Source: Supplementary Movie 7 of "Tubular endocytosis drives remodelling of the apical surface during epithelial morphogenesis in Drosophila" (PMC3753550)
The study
The authors film live early Drosophila embryos during cellularization, when a layer of nuclei sharing one cytoplasm is divided into separate cells by ingrowing plasma membrane furrows. They test whether membrane uptake (endocytosis) is involved in reshaping the apical surface, the outer face of the forming cells.

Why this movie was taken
It is part of the description of endosome behaviour in embryos without a stated mutation or treatment. The embryo expresses YFP::Rab5 from a transgene (white); Rab5 is a small GTPase found on the plasma membrane, clathrin-coated vesicles and early endosomes, and bright puncta are taken as Rab5-positive endosomes. No separate membrane or nuclear marker is shown. Single panel: a sagittal cross-section, so the apico-basal axis of the cells lies in the image plane; apical and basal are not labelled. Spinning disc confocal, mid-cellularization. The printed clock runs from 0 to 216 s over 118 frames, about 1.8 s apart. Scale bar 5 µm.

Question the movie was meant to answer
Where along the apico-basal axis are Rab5-positive endosomes found, and do they move, and if so in which direction and how far?

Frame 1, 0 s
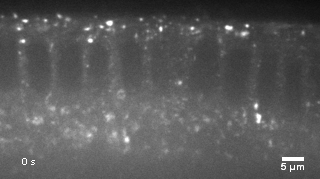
The embryo is dividing a shared cytoplasm into a sheet of tall cells. Nuclei sit in a single layer beneath the surface while plasma membrane furrows grow inward between them, and in other work the apical surface, initially rich in microvillus-like folds, flattens as this proceeds. Rab5 helps newly internalised vesicles fuse into early endosomes, so its puncta can show where internalised membrane may be collecting. Known microtubule arrays run from apical centrosomes down around the nuclei, offering tracks for dynein-driven apical and kinesin-driven basal transport. The movie tests whether endosomes use this axis, and in which direction.

At this moment the nuclei, seen as elongated zones that exclude YFP::Rab5, are roughly 12 µm long, fitting mid-cellularization. The side facing the dark exterior must be apical. The brightest, most compact endosomes crowd within a few micrometres of that surface, consistent with active apical uptake, although one frame cannot show where they formed. Few puncta occupy the narrow lanes between nuclei, where faint signal probably combines furrow membrane and cytoplasm. Below the nuclei, Rab5 marks dimmer, larger clusters, a ring about 2 µm across that is probably an enlarged endosome, a short tubule-like strand, and a few bright bodies. Furrow tips cannot be located without a membrane marker.

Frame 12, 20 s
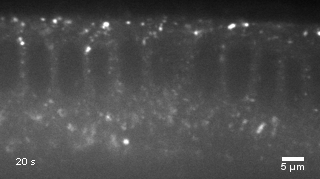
Some Rab5 endosomes are now moving basally, while most of the bright apical population stays just under the surface. One compact endosome beside the lower part of a nucleus descends about 3.5 µm in 11 s (about 0.3 µm/s), then dims but can still be followed into the sub-nuclear cytoplasm, about 6 µm in all by 20 s. The dimming may mean that it is leaving the focal plane, breaking up or shedding Rab5. Just beneath two other nuclei, a small punctum catches up with a larger elongated body within about 4 s. They may have fused or only overlapped; the body moves about 2–3 µm basally by 11 s, then stalls.

Near the apical end of another lane, an endosome creeps about 2 µm basally over 20 s. A bright basal body barely moves, so these differing displacements are not whole-embryo drift. Given the known microtubule layout, basal runs would be plus-end directed, probably kinesin-driven, though neither motors nor tracks are labelled. No comparably clear apical run is evident yet.

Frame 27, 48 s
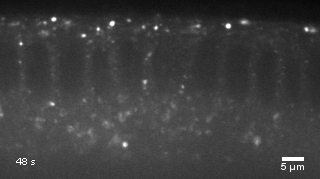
Rab5 endosomes are now leaving the apical zone and running basally along the full height of the nuclei, in at least four separate lanes. One starts beside the apical part of a nucleus, moves at about 0.3–0.5 µm/s, then speeds up to 0.6–0.7 µm/s, covering about 9 µm by 39 s. Around 26–31 s it overlaps a smaller punctum and emerges ahead of it, so it either overtakes it or briefly fuses and splits. It pauses and dims near the nuclear base but does not vanish; both puncta pass beneath the nucleus by 48 s. Two others travel roughly 9–10 µm at about 0.5–0.6 µm/s, one ending bright beneath the nuclei. A fourth covers about 8 µm, slowing midway and resuming, with a smaller punctum just basal to it.

These long, directed, stop-and-go runs argue against diffusion and fit motor transport, probably kinesin on the known apico-basal microtubules. Most bright apical endosomes stay put, so departure seems selective. I see no comparable apical run. Apically internalised membrane may thus be carried toward the basal pool, though its origin, and any delivery to furrows, remain untested here.

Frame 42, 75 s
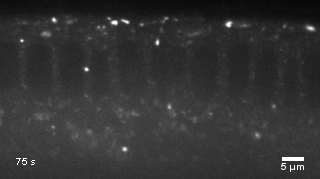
Rab5 endosomes keep leaving the apical pool for the basal cytoplasm, and this interval catches one departing. A bright endosome lingers beneath the surface until about 62 s, then enters the lane between two nuclei and accelerates from roughly 0.35 to 0.6 µm/s, ending about halfway down. A second has crept about 3 µm toward its lane. The delay followed by acceleration suggests that engaging motors or tracks, rather than endosome formation, triggers departure.

Earlier travellers slow beneath the nuclei. One covers about 6 µm at 0.35–0.4 µm/s, then dims among curved and elongated basal structures; another descends about 5 µm, then stalls and dims. A third appears near a nuclear base at 66 s, probably entering the focal plane, and runs basally at about 0.6 µm/s.

The sub-nuclear pool also moves the other way. A large body, partly ring-shaped with a bright cap, shifts about 3 µm apically between 66 and 74 s and comes to rest just under a nuclear base; another rises about 3–4 µm from 61 s. Dynein may act here, so basal transport is not the only movement available. Other apical endosomes remain, some elongating or touching neighbours, so the apical pool is not emptied.

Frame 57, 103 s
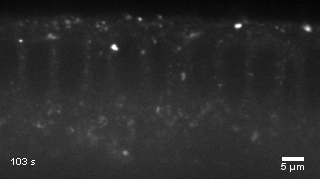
Rab5 endosomes now complete the apical-to-basal trip, and one can be followed for nearly all of it. From just basal to the surface pool it passes the whole height of a nucleus and reaches the sub-nuclear cytoplasm, about 15 µm in 28 s. Its speed varies between roughly 0.4 and 0.7 µm/s without a clear reversal, suggesting sustained, probably kinesin-driven transport along microtubules. The endosome that was halfway down its lane covers another 8 µm at about 0.55 µm/s, then stops abruptly just beneath the nucleus and lingers there, dimming, from about 94 s.

More endosomes follow. A bright one at the surface stretches along the apico-basal axis and moves about 2 µm, nearly stalls, then runs at about 0.5 µm/s after 99 s. It brightens meanwhile, through refocusing, fusion or Rab5 recruitment. Two dimmer ones descend 4–5 µm between 94 and 103 s. Another at the top of a lane stays put, as do two bright apical endosomes, so departure remains selective. The sub-nuclear body that had shifted apically returns about 3 µm basally by 88 s. No long apical run appears beside the nuclei.

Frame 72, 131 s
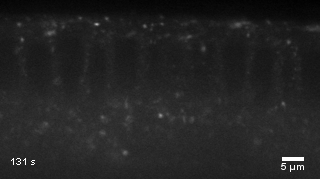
Rab5 endosomes carry on through the lanes to the basal cytoplasm, and this interval shows how a trip ends. The bright endosome that had just left the surface pool descends about 12–13 µm in 28 s. It speeds up to roughly 0.7 µm/s beside the nucleus, then slows to about 0.15 µm/s below it, becoming dimmer, irregular and finally streak-like. It may be tubulating, breaking up, shedding Rab5 or leaving focus. Its slowing in the sub-nuclear zone, where others stalled, suggests motor release or less ordered tracks there.

In other lanes, a dimmer endosome covers 8–9 µm at about 0.6 µm/s, and an elongated one becomes two puncta near the nuclear base, by splitting or a follower catching up; the basal one runs on while the other stalls. Another descends about 6 µm from 118 s.

Transport below the nuclei also runs apically. A ring-shaped, bright-capped endosome climbs about 4 µm at 0.4 µm/s between 102 and 113 s, up to the nuclear base, then drifts back about 2.5 µm. Its cap leads the climb, as if minus-end motors such as dynein were pulling there. Two bright surface endosomes do not enter lanes; they dim and spread along the surface, through reshaping or focus change. A deep basal body stays almost still.

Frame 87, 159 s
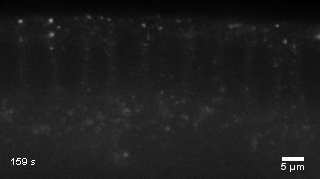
Rab5 endosomes still run basally, and one shows the end of its trip more clearly than before. The endosome just below the apical pool at 131 s descends about 11 µm by 149 s at a steady 0.6 µm/s. At 136 s it is drawn into a teardrop with its narrow tip leading basally, as if motors, probably kinesins, were pulling on its front. By about 146 s it looks two-lobed. On reaching the sub-nuclear cytoplasm it gives way to several dim pieces that slow to roughly 0.25 µm/s and spread out. This strengthens the case for tubulation or break-up on arrival, though mixing with resident endosomes or focus change could contribute.

A second endosome runs down a distant lane at about 0.7 µm/s, then slows to roughly 0.2 µm/s below the nuclei, about 14 µm in all by 159 s. A sub-nuclear endosome creeps about 3 µm basally.

One dim endosome goes the opposite way. From about 150 s it climbs some 4 µm out of the sub-nuclear cytoplasm to the base of a lane, probably drawn by dynein. Apically, one large body brightens, then spreads along the surface without descending, while bright puncta line up at the top of another lane, possibly awaiting transport.

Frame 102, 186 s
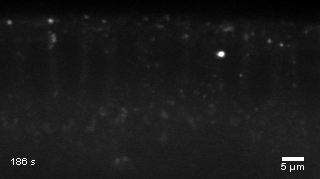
A giant Rab5-bearing cargo now leaves the apical pool, while another endosome makes a clear apical run. Two neighbouring patches beneath the surface brighten at 161–162 s and draw together into one compact body by 166 s. Its total signal rises about sixfold, more than the visible patches supply, so material probably also entered from outside the focal plane. The body, about 1.5 µm across and brighter than any other, moves about 3 µm basally by 168 s, pauses until about 174 s, then descends another 3 µm at 0.2–0.3 µm/s. Its long axis turns from along the lane to across it, as if tumbling or squeezing past the nucleus. It may be a giant endosome; autofluorescence cannot be excluded.

Elsewhere a dim endosome climbs its lane from the nuclear base to about half the nuclear height, nearly 6 µm in 15 s, brightening, then reverses and slips back about 2 µm after 175 s. Its whole climb began in the sub-nuclear cytoplasm and covers about 10 µm. Dynein followed by kinesin could explain the switch.

A tiny punctum runs basally at 0.6–0.7 µm/s in the lane next to the giant. A surface endosome drops about 2.5 µm at 177–181 s, then nearly stalls. The puncta atop another lane mostly gather into a cluster that creeps basally; the uppermost stays.

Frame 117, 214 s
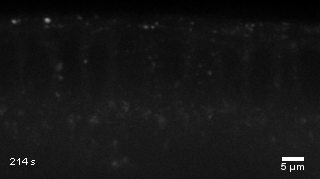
Even the giant cargo completes the trip to the basal cytoplasm. The body crosses the rest of the nuclear height, about 11 µm by 210 s, speeding up from roughly 0.4 to 0.5 µm/s. Its signal declines from about 190 s, and it becomes diffuse near the nuclear bases and is almost gone by 214 s. This directed run makes transport of a large endosome, probably by kinesins, more likely, though its identity is unproven. The fading could be break-up, Rab5 loss or defocus.

Departures continue. One of two neighbouring endosomes creeps until 196 s, runs basally at about 0.5 µm/s and dims; its neighbour stays put. The cluster gathered atop another lane leaves after 196 s, descends about 6 µm and divides into two bodies by 212 s. A bright surface endosome stays parked, and the deep basal body barely moves.

Across the movie, long runs beside the nuclei are overwhelmingly apical-to-basal, up to about 15 µm, with one clear apical run of about 10 µm as the exception. Their origin by apical uptake remains inferred.

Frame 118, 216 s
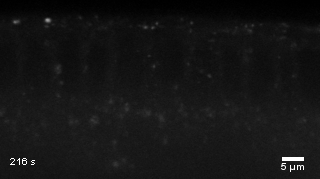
Rab5 endosomes are still travelling basally as the movie ends, but a single 1.8 s step adds little. In one lane, an endosome beside the middle of a nucleus seems to drop about 1.5 µm and dim. In the neighbouring lane, the lower of the two bodies from the departed cluster moves about 1.2 µm while the upper one shifts much less, so the two may now be moving independently. These steps correspond to roughly 0.7–0.8 µm/s, near the top of the earlier range, but one step cannot fix a speed.

The two brightest surface endosomes and the sub-nuclear clusters hold their positions, so the whole embryo has not drifted. Transport therefore shows no sign of stopping, and both the apical and basal pools persist. Basal movement probably reflects kinesin on microtubules, but whether this cargo supplies the growing furrows cannot be judged without a membrane marker.

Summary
During mid-cellularization, furrows divide the syncytium into tall cells while early endosomes move internalised membrane; in other work, disrupting Rab5 slows or stops furrow ingression (PMC10445802). Rab5 endosomes form two pools in this embryo: compact, bright ones just beneath the apical surface, and dimmer clusters and rings below the nuclei (0 s). Individual endosomes leave the apical pool and descend between nuclei. Runs in several lanes are evident by 48 s, and one endosome covers about 15 µm between 75 and 103 s. Typical speeds are 0.4–0.7 µm/s, with pauses and accelerations, which fits motor transport, probably by kinesins on the known apico-basal microtubules. Below the nuclei many endosomes slow and dim, and one gives way to several dim pieces (about 149–159 s). Movement there goes both ways: a ringed endosome shuttles 3–4 µm (66–88 and 102–124 s), and one endosome climbs about 10 µm apically (150–174 s). A very bright body about 1.5 µm across gathers beneath the surface at 161–166 s and descends, fading by 214 s. Other apical endosomes stay parked, and departures continue to the end. The deep basal body sinks only about 5 µm over the movie, far slower than the runs. Signal falls across the whole field, probably through bleaching, so overall dimming does not show that the pools are emptying.

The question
The movie answers the question clearly for position and main direction, and partly for distance. Rab5 endosomes occupy the apical cytoplasm, the lanes between nuclei and the sub-nuclear cytoplasm (0, 48, 131 and 216 s). Many move, and beside the nuclei fast movement is basal about ten times as often as apical: several lanes at 20–48 s, the fullest run at 75–103 s, others at 103–159 s, and the large body at 161–210 s. The clear exception is the apical run at 150–174 s, which ended halfway up a nucleus and reversed. Below the nuclei, the two directions are nearly balanced. Basal runs commonly span 8–12 µm, up to about 15 µm. These are minimum distances, because endosomes fade or leave the single plane, and further dim apical runs could be missed. Apical uptake, the motor and delivery to furrows are not shown.

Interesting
1. Departure is selective: some endosomes wait at the surface and then accelerate into a lane (62–75 s), while neighbours stay (214 s). Motor recruitment or track access, rather than endosome formation, may set the timing. The behaviour is clear, the cause a guess. The kinesin-3 Klp98A is one candidate: in fly wing discs its loss leaves Rab5 endosomes apical (PMC7438014). Test: image Rab5 with microtubules, then deplete Klp98A and other motors.

2. The sub-nuclear zone is where one-way traffic ends. Endosomes slow, dim and sometimes seem to break up (131, 149–159 s), and a ringed endosome shuttles both ways. Cargo may be sorted here, with dynein and kinesin more evenly matched or microtubules less ordered. I am sure of the slowing and shuttling, less of break-up, since defocus also dims. Test: fast volumetric imaging with Rab5 plus Rab7 or Rab11, with and without dynein inhibition.

3. The giant body draws together from two surface patches, turns its long axis, then reaches about 0.5 µm/s (161–210 s), near normal speed. Several motors might share a large load. I am sure of the motion, unsure of its identity and how much entered from outside the plane. Test: check for autofluorescence in embryos lacking YFP, and image it in three dimensions with labelled membrane.

